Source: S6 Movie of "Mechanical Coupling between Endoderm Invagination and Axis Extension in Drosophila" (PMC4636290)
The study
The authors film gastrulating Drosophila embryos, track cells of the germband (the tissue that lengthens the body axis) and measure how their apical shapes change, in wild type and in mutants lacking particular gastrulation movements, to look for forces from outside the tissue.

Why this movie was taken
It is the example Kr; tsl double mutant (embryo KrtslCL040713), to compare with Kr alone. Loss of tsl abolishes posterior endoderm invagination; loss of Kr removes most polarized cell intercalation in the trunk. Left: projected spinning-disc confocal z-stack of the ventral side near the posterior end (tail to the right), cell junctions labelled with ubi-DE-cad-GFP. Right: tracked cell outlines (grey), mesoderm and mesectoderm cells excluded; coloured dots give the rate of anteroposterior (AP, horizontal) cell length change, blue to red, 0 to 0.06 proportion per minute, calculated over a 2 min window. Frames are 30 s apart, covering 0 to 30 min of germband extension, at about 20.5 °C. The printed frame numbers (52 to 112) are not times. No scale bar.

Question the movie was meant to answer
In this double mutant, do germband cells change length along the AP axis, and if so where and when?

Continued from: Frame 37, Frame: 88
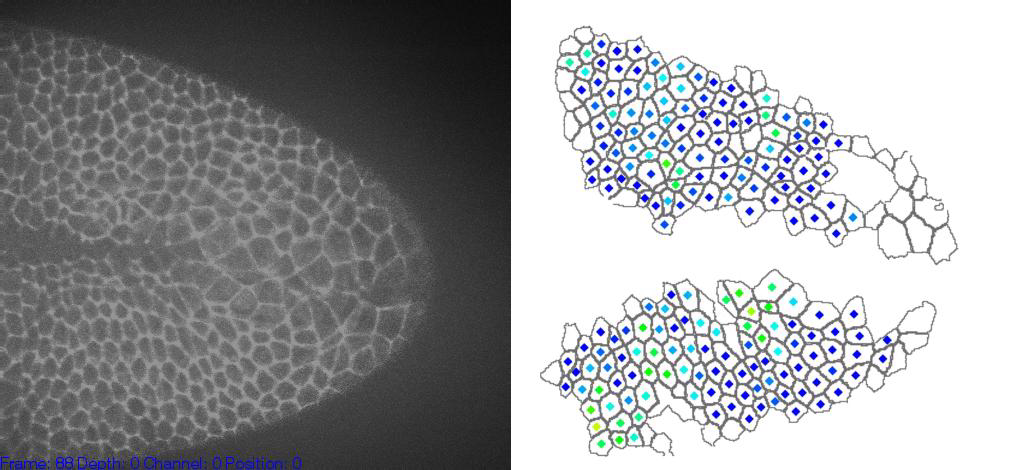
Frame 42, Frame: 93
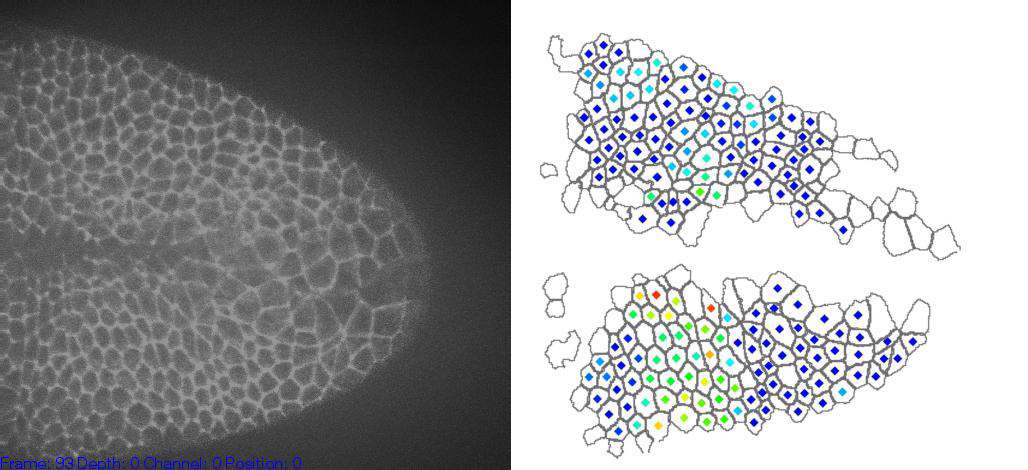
Germband cells on the opposite flank now elongate along AP together in an anterior-central band, while the posterior tissue shows no elongation. Over 2.5 min, scattered cells at 1-3% per minute become a coherent patch. Several cells peak near the top of the scale and then ease, but the band holds and spreads from the lateral edge to the midline side, mostly at about 3-4%. The fastest midline-side cells appear only in the last 30 s and need confirming; the earlier midline-side cluster has faded.

The stretch has thus been renewed away from the tail, so my picture of a single posterior strain dying out was too simple. Behind a sharp boundary, the posterior cells are not idle: their outlines shorten along AP by about 2-3% per minute and, nearest the tail, lose apical area. The band cells gain area without shortening across the axis, so this is not delayed rounding after mesoderm's pull. Either the posterior cells contract and draw out the band, or they are compressed as it lengthens; the movie cannot tell which leads. Neither is a tail pull, as expected without endoderm invagination. The flanks have also stopped converging on the midline. The better-tracked flank shows only small, changing patches, and its most anterior cells shorten too.

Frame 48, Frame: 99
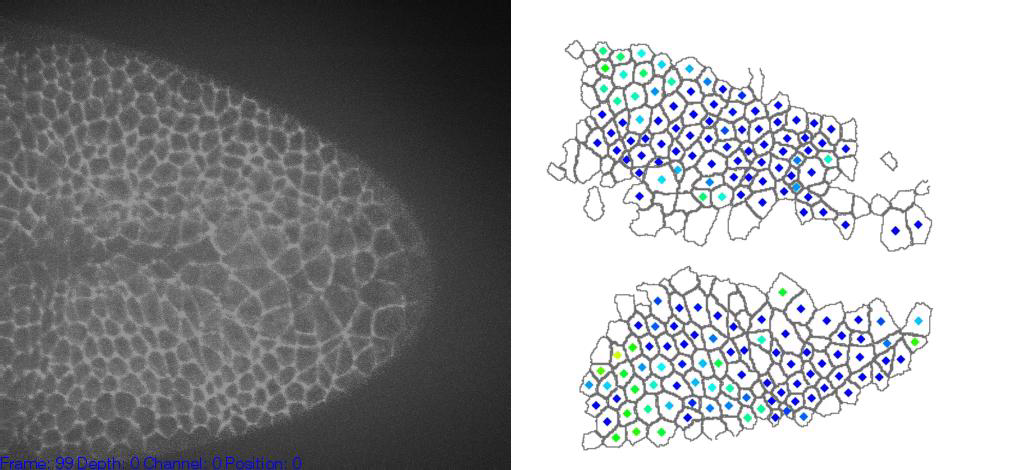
Germband cells on the opposite flank hold their anterior-central AP stretch for about another 2 min, then mostly lose it. Elongation spans most of this region, largely at 2-4% per minute. The fast midline-side cells keep elongating, so that signal was real, while a few cells beside the non-lengthening posterior tissue briefly reach the top of the scale. Over the last minute the midline side falls to near zero first, leaving about 2-3% mainly toward the anterior-lateral edge. The better-tracked flank gains a modest anterior-lateral patch, about 2-3%, which dips once and returns. My one-sided picture therefore weakens, although tracking edges remain a concern.

Most posterior cells read near zero, but cells near the tail on both flanks are shortening along AP by about 2% per minute and losing about 3-4% of apical area per minute. The tail region is therefore contracting or being compressed while anterior neighbours lengthen, the reverse of a tail pull; foreshortening over the pole may exaggerate it. Two or three rearmost cells rise only at the end. Local strain exchange, perhaps with residual rearrangement, is now more plausible than recovery from mesoderm's pull.

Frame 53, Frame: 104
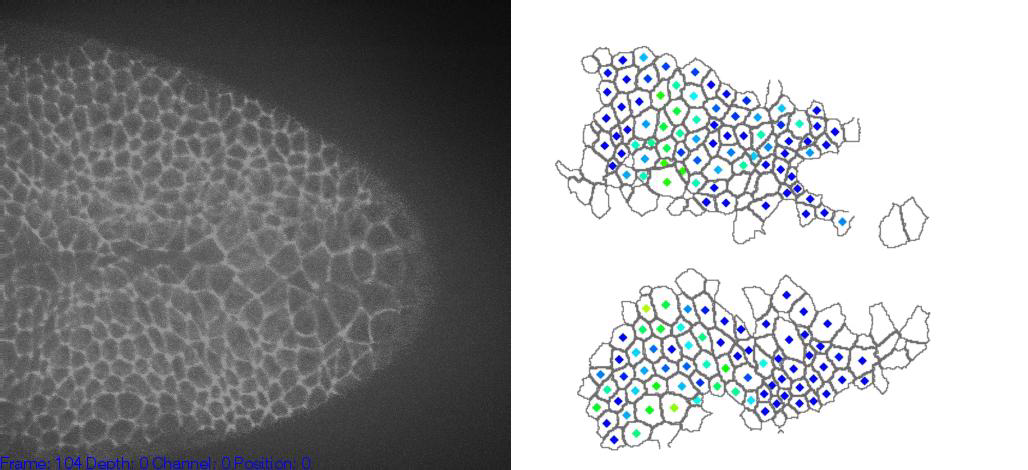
Germband cells on both flanks are now elongating along AP in anterior-central patches. On the opposite flank, the fading stretch I described returns: a lateral cluster holds about 4-6% per minute for 1-1.5 min and then eases, while moderate elongation spreads across the anterior-central region and back toward the midline. On the better-tracked flank, the anterior-lateral patch fades. A midline-side group fluctuates, peaks near the top of the scale for 30 s, then settles within a band at roughly 2-3% that reaches laterally.

The crowded posterior cells mostly stay near zero, and those nearest the tail on the opposite flank are still shortening along AP by about 3% per minute and losing apical area; the other flank shows no clear shortening now. The rearmost cells on the opposite flank flare only briefly before most drop out of measurement. Without endoderm invagination, there is still no sustained tail pull. Elongation in front of shortening tissue favours local strain exchange, with residual rearrangement possible. Several of the fastest cells are apically large and round, so rounding before division might contribute, since the first lateral ectoderm divisions come at about 32 min in wild type (PMC11081494), but no division is clear here.

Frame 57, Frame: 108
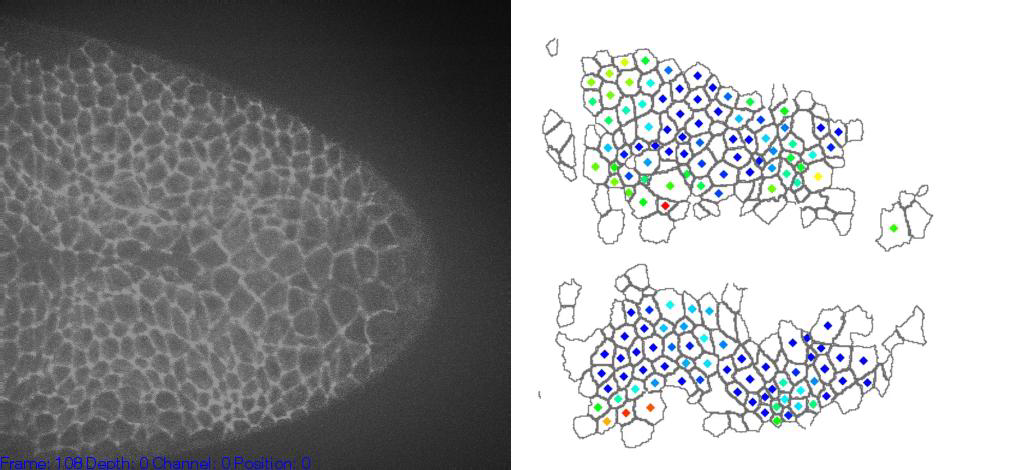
Germband cells on the two flanks now diverge, as the shared anterior-central elongation breaks into shorter-lived patches. On the better-tracked flank, the central band weakens within 30 s. A patch just behind it reaches about 3% per minute and fades, while anterior-lateral cells climb over 1.5 min to about 3-4%. Cells nearer the tail reach about 2-3% only in the last 30 s, when several newly measured midline-side cells also appear fast; both need confirming.

On the opposite flank, elongation retreats to the border with the crowded posterior cells, then mostly falls to near zero. A few of those crowded lateral cells now lengthen at about 2-3% for 30-60 s, their first such sign in several minutes. Large anterior-lateral cells jump near the top of the scale only at the end; rounding before division is possible, but an outline error at the tracking edge is equally plausible.

Such shifting patches fit local strain exchange or residual rearrangement better than a sustained tail pull, which the missing endoderm invagination should remove.

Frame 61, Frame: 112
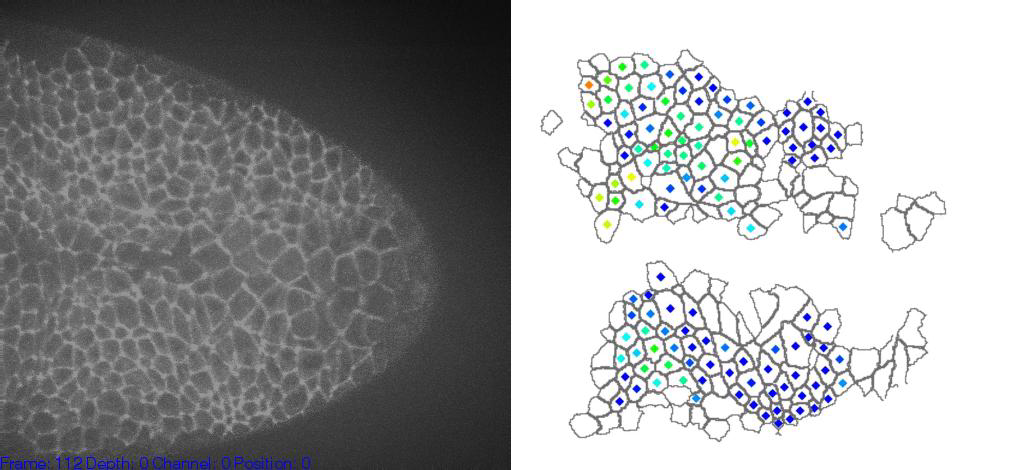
Germband cells end the recorded 30 min still lengthening along AP only in local patches. On the better-tracked flank, the tail cells' late rise is not sustained: most drop within 30 s, isolated midline-side cells stay fast slightly longer, and those still measured finish near zero. Anterior-lateral elongation holds at about 3% per minute, and over the last minute central cells rise together to 2-3%, needing confirmation. The four fastest anterior midline-side cells peak for only 30 s.

On the opposite flank, the crowded posterior cells return to near zero. The large anterior-lateral cells stay fast for 1.5 min before dropping out of measurement, making a single-frame outline error less likely; no division is visible.

Across the movie, AP stretch occurs without endoderm invagination. At about 8-15 min it is mainly posterior and does rise toward the tail on both flanks, but only for those minutes, and largely as cells shorten across the axis. Later it is anterior-central, while tail-side cells shorten. Recovery from mesoderm's pull probably drives much of the first phase, and local strain exchange or residual rearrangement the second. A stronger posterior gradient in Kr alone, with cells gaining apical area, would implicate endoderm pull.

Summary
The germband is an epithelium joined by E-cadherin junctions. Normally, polarized cell intercalation and AP cell stretching together lengthen the axis; here Kr loss removes most trunk intercalation and tsl loss removes posterior endoderm invagination. At 0 min (frame 52), cells beside the ventral midline are long across the axis, and on the better-tracked flank cells keep lengthening that way until about 3 min, probably because internalizing mesoderm still pulls them ventrally. From about 4 to 13 min, cells on both flanks shorten across the axis and become rounder. AP elongation meanwhile comes first in small, brief patches (to about 6 min), then from about 8 to 15 min becomes broader and faster toward the tail, peaking around 10-13 min (frame 76), when some ventral-edge cells reach about 6% per minute. It fades as shortening across the axis ends, and by about 18 min it has largely gone. From about 18 to 26 min, anterior-central cells elongate instead, first on one flank (20.5 min, frame 93) and later on both, while cells near the tail shorten along AP by about 2-3% per minute and lose apical area. Local patches remain at 30 min (frame 112). The tissue probably first recovers from mesoderm's pull, then redistributes local strain.

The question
Yes, germband cells change length along AP, but modestly, unevenly and transiently. Elongation is patchy at first (frame 64, 6 min) and biased to the posterior half at about 8-15 min (frame 76), with a temporary gradient rising toward the tail on both flanks: about 1% per minute anteriorly to 2-4% posteriorly. It is then anterior-central on one flank (frame 93), with tail-side shortening that the zero-clipped scale hides but the outlines show, and local at the end (frame 112). In the Kr-alone example, posterior cells elongate at about 6-10% per minute over about 8-15 min and gain apical area at about 8-12% per minute; here they reach about 2-4.5% with little area gain and shorten across the axis. Wild-type AP elongation also comes with area increase, read as tension (PMC11081494). The comparison therefore supports the endoderm adding a strong posterior pull, with a weaker stretch persisting without it. It rests on one embryo per genotype, sparse tracking near the curved pole and fields that may not match exactly.

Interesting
1. Posterior cells near the midline round up rather than enlarge: tracked cells about half as long along AP as across it at 5.5 min become nearly isotropic by 12 min (frame 76) with apical area almost unchanged. This probably reflects release from mesoderm's pull, which is known to stretch ectoderm across the axis (PMC11081494). The shape change is clear; how much of the AP elongation it explains is uncertain, since the fastest cells on one flank also gain area. Test by adding twist to Kr; tsl, with membrane markers.

2. Lengthening anterior-central cells meet small, crowded posterior cells that shorten along AP at a fairly sharp border on one flank (frame 93). Posterior cells may be compressed as their neighbours stretch, or may contract and stretch them, or residual patterning may divide the tissue. I am fairly sure of the opposed length changes, unsure of their cause. Test with laser cuts on both sides, a myosin II reporter and pair-rule reporters.

3. The flanks elongate out of step (frames 76 and 93), suggesting locally generated strain. The embryo rolls only slowly, and rolling about the long axis should mainly alter lengths across the axis, but curvature and tracking gaps could still bias the comparison, so confidence is moderate. Test with light-sheet imaging of both flanks, curvature correction and more embryos.

